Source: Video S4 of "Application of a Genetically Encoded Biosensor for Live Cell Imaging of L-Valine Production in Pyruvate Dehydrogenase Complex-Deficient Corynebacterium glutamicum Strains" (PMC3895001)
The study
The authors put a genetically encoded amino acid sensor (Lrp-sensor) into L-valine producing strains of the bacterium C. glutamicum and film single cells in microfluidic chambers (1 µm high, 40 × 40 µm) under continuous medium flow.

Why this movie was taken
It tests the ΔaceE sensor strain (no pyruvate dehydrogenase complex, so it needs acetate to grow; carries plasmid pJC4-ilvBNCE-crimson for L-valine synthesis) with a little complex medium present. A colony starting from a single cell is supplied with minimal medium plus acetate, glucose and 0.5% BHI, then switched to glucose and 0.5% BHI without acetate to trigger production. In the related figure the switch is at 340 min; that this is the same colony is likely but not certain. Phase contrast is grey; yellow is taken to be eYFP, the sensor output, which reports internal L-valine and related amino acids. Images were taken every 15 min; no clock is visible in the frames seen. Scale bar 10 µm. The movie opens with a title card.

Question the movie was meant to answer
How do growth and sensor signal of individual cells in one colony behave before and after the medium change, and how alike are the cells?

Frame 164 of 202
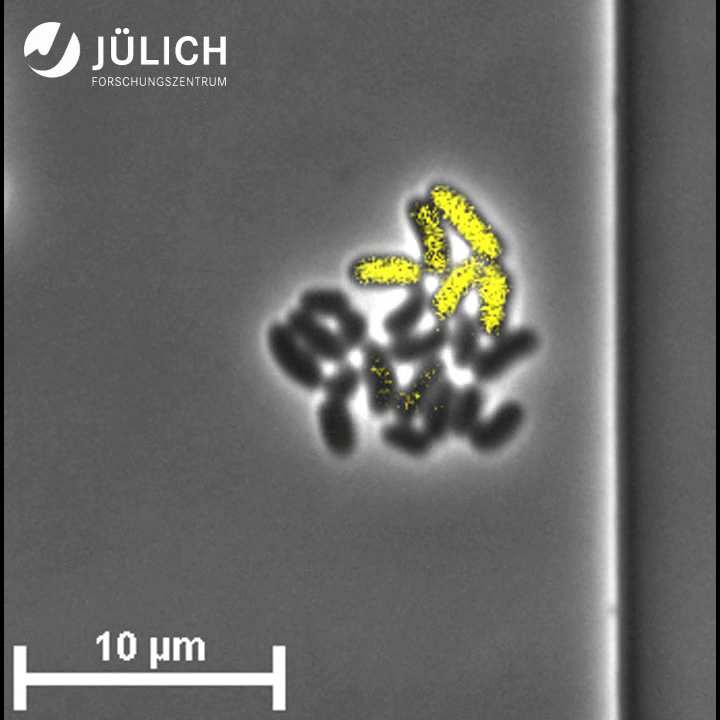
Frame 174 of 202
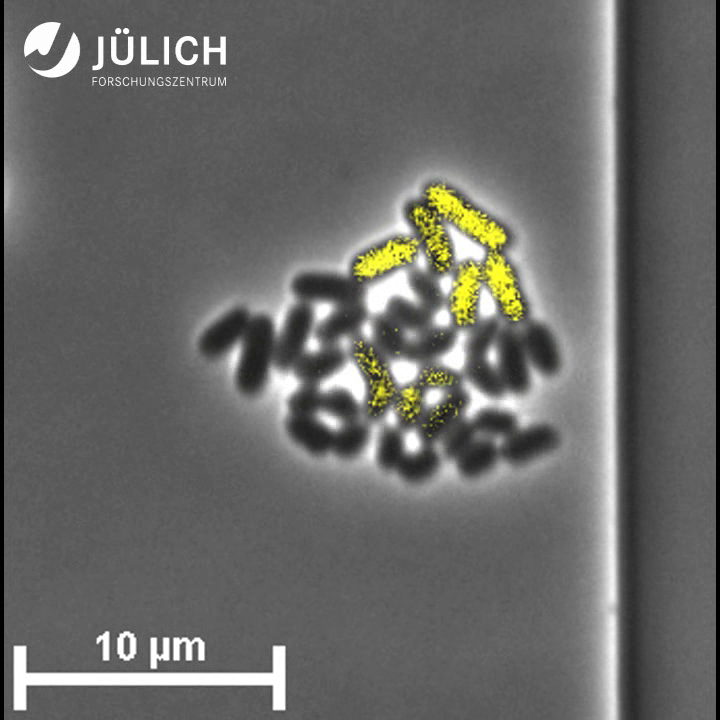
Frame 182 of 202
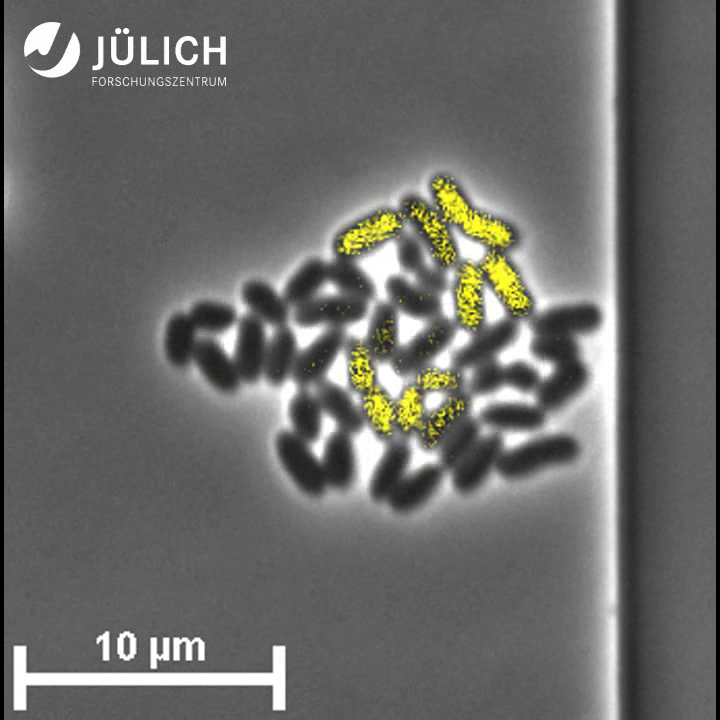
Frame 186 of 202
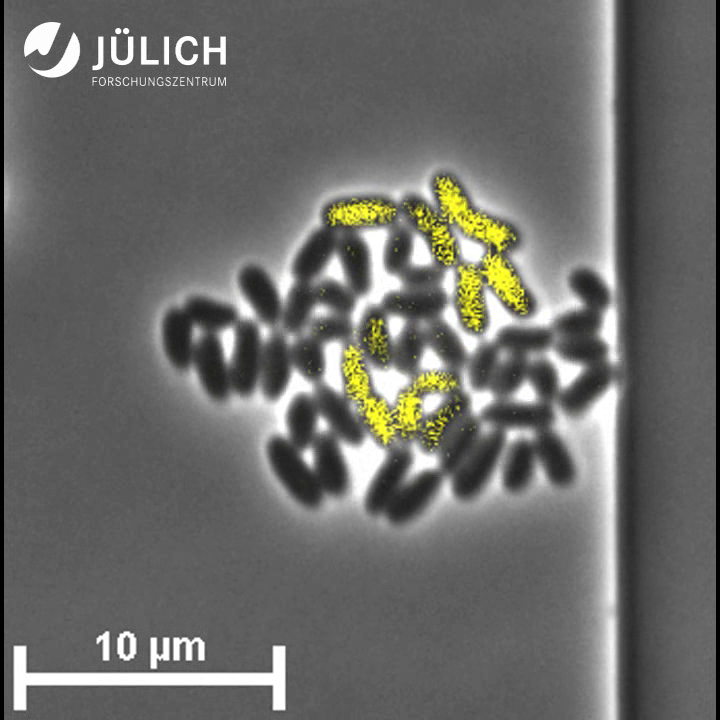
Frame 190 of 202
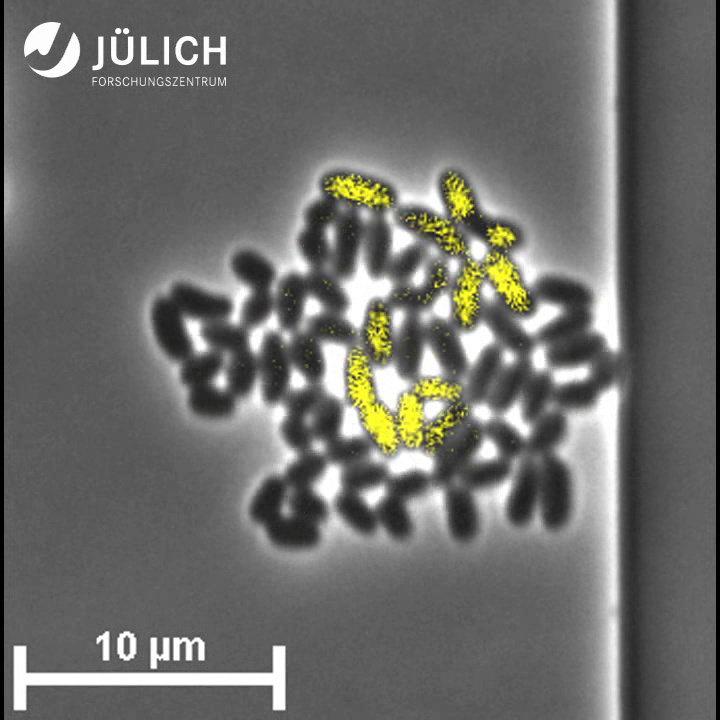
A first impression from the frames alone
A proliferating dark lineage repeatedly regenerates producer cells in separate branches. Seen: faint specks start in a central cell around 150-161 and become a bright cluster by 182-196; further separate cells light up from 179 to 202. Inference: the lineage retains a working sensor and can raise internal valine or related amino acids. A stable, complete loss of valine synthesis does not fit. Recurrent onset in small related groups looks like stochastic, heritable switching, or like plasmid copy number drifting upward again by uneven partition. Local nutrient change is another option, but lit and dark cells touch.

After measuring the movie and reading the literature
Growing dark cells light up again, centre first
After the medium change, the one bacterial lineage that kept dividing without a visible signal later gave rise to glowing cells in several branches (20 of 75 tracked cells), at first only among cells surrounded by others; the paper already reports the late switch, and why the enclosed cells go first is untested.

The cause could not be tested here: no solute, raw fluorescence or plasmid signal is available, and lineages were tracked automatically. What is seen is narrower.

After acetate is withdrawn, most cells of this colony slow or stop and light up, while one stays dark and keeps dividing. That dark lineage later makes new lit cells. One central cell shows specks at frame 150, its neighbours follow by 162-172, and further cells light in the upper centre, left centre, upper left and lower left up to frame 202. At the end 20 of 75 tracked dark-lineage cells are lit, in 6 of 8 traceable branches. Signal climbs steadily in the same cells, so it is not noise, and a bright branch grows 3.1-fold while a mostly dark one grows 10.5-fold.

The first reader's inference that the lineage keeps a working sensor and can raise the sensed amino acids is supported. Its preferred causes, chance heritable switching or plasmid drift, are incomplete or untestable. All 8 of 8 lit cells at frame 190 lie in the inner third of the dark lineage by depth; by 202 it is about 14 of 20. Branch identity still matters once depth is removed, so position alone does not explain it.

Several results speak against a causal role for position. Only 3 of 15 overlapping tests of depth before lighting were significant, although all 15 point the same way. Within branches fixed at frame 170, depth mattered in 1 of 4 frames. Cells that light also grow less in 12 of 15 tests, so slow cells being wrapped by growing relatives remains possible, and nearness to producers is not separated from depth.

In Video S5, 3 of 3 mixed colonies gain late lit cells, but clear interior-first onset is seen in 1, colony 4, which also lights an outgrowth at its edge. Video S1, without complex medium, has no comparable dark dividing lineage.

The core finding is in the source paper: its text says some descendants later switched, Fig 5 shows this colony with a lineage tree and a rising trace, and Fig S3 gives late-switch traces. Fig S1B shows lit cells inside a dark rim without comment; the Fig S2 image was not opened. Interior gradients are known from simulation in C. glutamicum chambers and from yeast monolayers. What is left as new is the early interior-first order in two colonies, a modest addition.

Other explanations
1. Reverse causation by geometry (about 20%): cells that slow for any reason are wrapped by growing relatives. For: growth over the same window is lower in cells that light in 12 of 15 overlapping tests; bright branches 12 and 15 grow little. Against: depth precedes visible signal at 186. Needs growth rate before signal onset from hand-checked lineages; not done.
2. Chance, heritable switching with no role for position (about 15%). For: branch effect survives depth correction; with ancestors at 170, depth adds little; about 6 of 20 lit cells at 202 lie outside the inner third. Against: 8 of 8 inner at 190, S5 colony 4.
3. Uptake of valine or related amino acids from nearby producers (about 5%). For: dark-lineage signal is higher nearer first producers from 174 on (rho -0.33 to -0.44), and cells about to light are nearer lit cells in 11 of 15 overlapping tests. Against: the first lit cells are not those touching producers, and early rho is +0.22 at 164. Not separated from depth.
4. Plasmid copy-number drift (about 3%). The sensor is chromosomal, so it would survive; crimson is not shown, so untestable here.
5. Threshold noise, bleed or saturation (about 2%): steady rise in the same cells, and Fig 5C quantifies one (blue trace).

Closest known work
Nearest: PMC3895001 (opened), the source paper: same colony, same late switch. Left as new: only the interior-first order and the kinship-against-depth comparison, in one colony plus S5 colony 4.
PMC5481542 (opened passages): simulates solute gradients in C. glutamicum colonies in similar chambers (0.8 um high) and cites gradients seen at low protocatechuic acid; same idea of interior depletion, no producer switch.
PMC6624017 (opened passages): yeast monolayers make nutrient gradients that set growth and gene expression by position; it summarises Co et al. 2019 (bacteria at low glucose with fermenting and acetate-respiring subpopulations). Same principle, different organism, larger scale.
PMC9093743 (abstract opening only): self-made nutrient gradients, antibiotic context.
PMC7031267 (abstract opening only): stochastic pulsing with a spatial gradient in B. subtilis biofilms.

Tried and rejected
Against my reading: depth over all cells, first producers included, was weak (rho 0.11, 0.12, -0.23, 0.25, 0.24 at 150-186, then 0.35-0.40). Within-branch depth with ancestors at 170 was mostly null. Depth before lighting: 12 of 15 tests not significant. S5 colony 5 at 150 is irregular (0.28, 0.37, 0.63, 0.64, 0.35 from edge to deep), colony 6 has small dips with depth, first producers are not separated in either, and colony tops are cut at the trap wall; colony 4 also lights an outgrowth at its top by 126-142 and part of its right rim by 150. Nearness to producers also tracks signal.
Failed or not used: first S5 profile caught only fragments of colonies, replaced by; S1 and S3 profiles mix cell-edge dimming with depth. No trend along the trap axis (rho x -0.15 to 0.10). Not run: hand-checked lineages, growth before onset, raw fluorescence, crimson. Video S2 not opened.

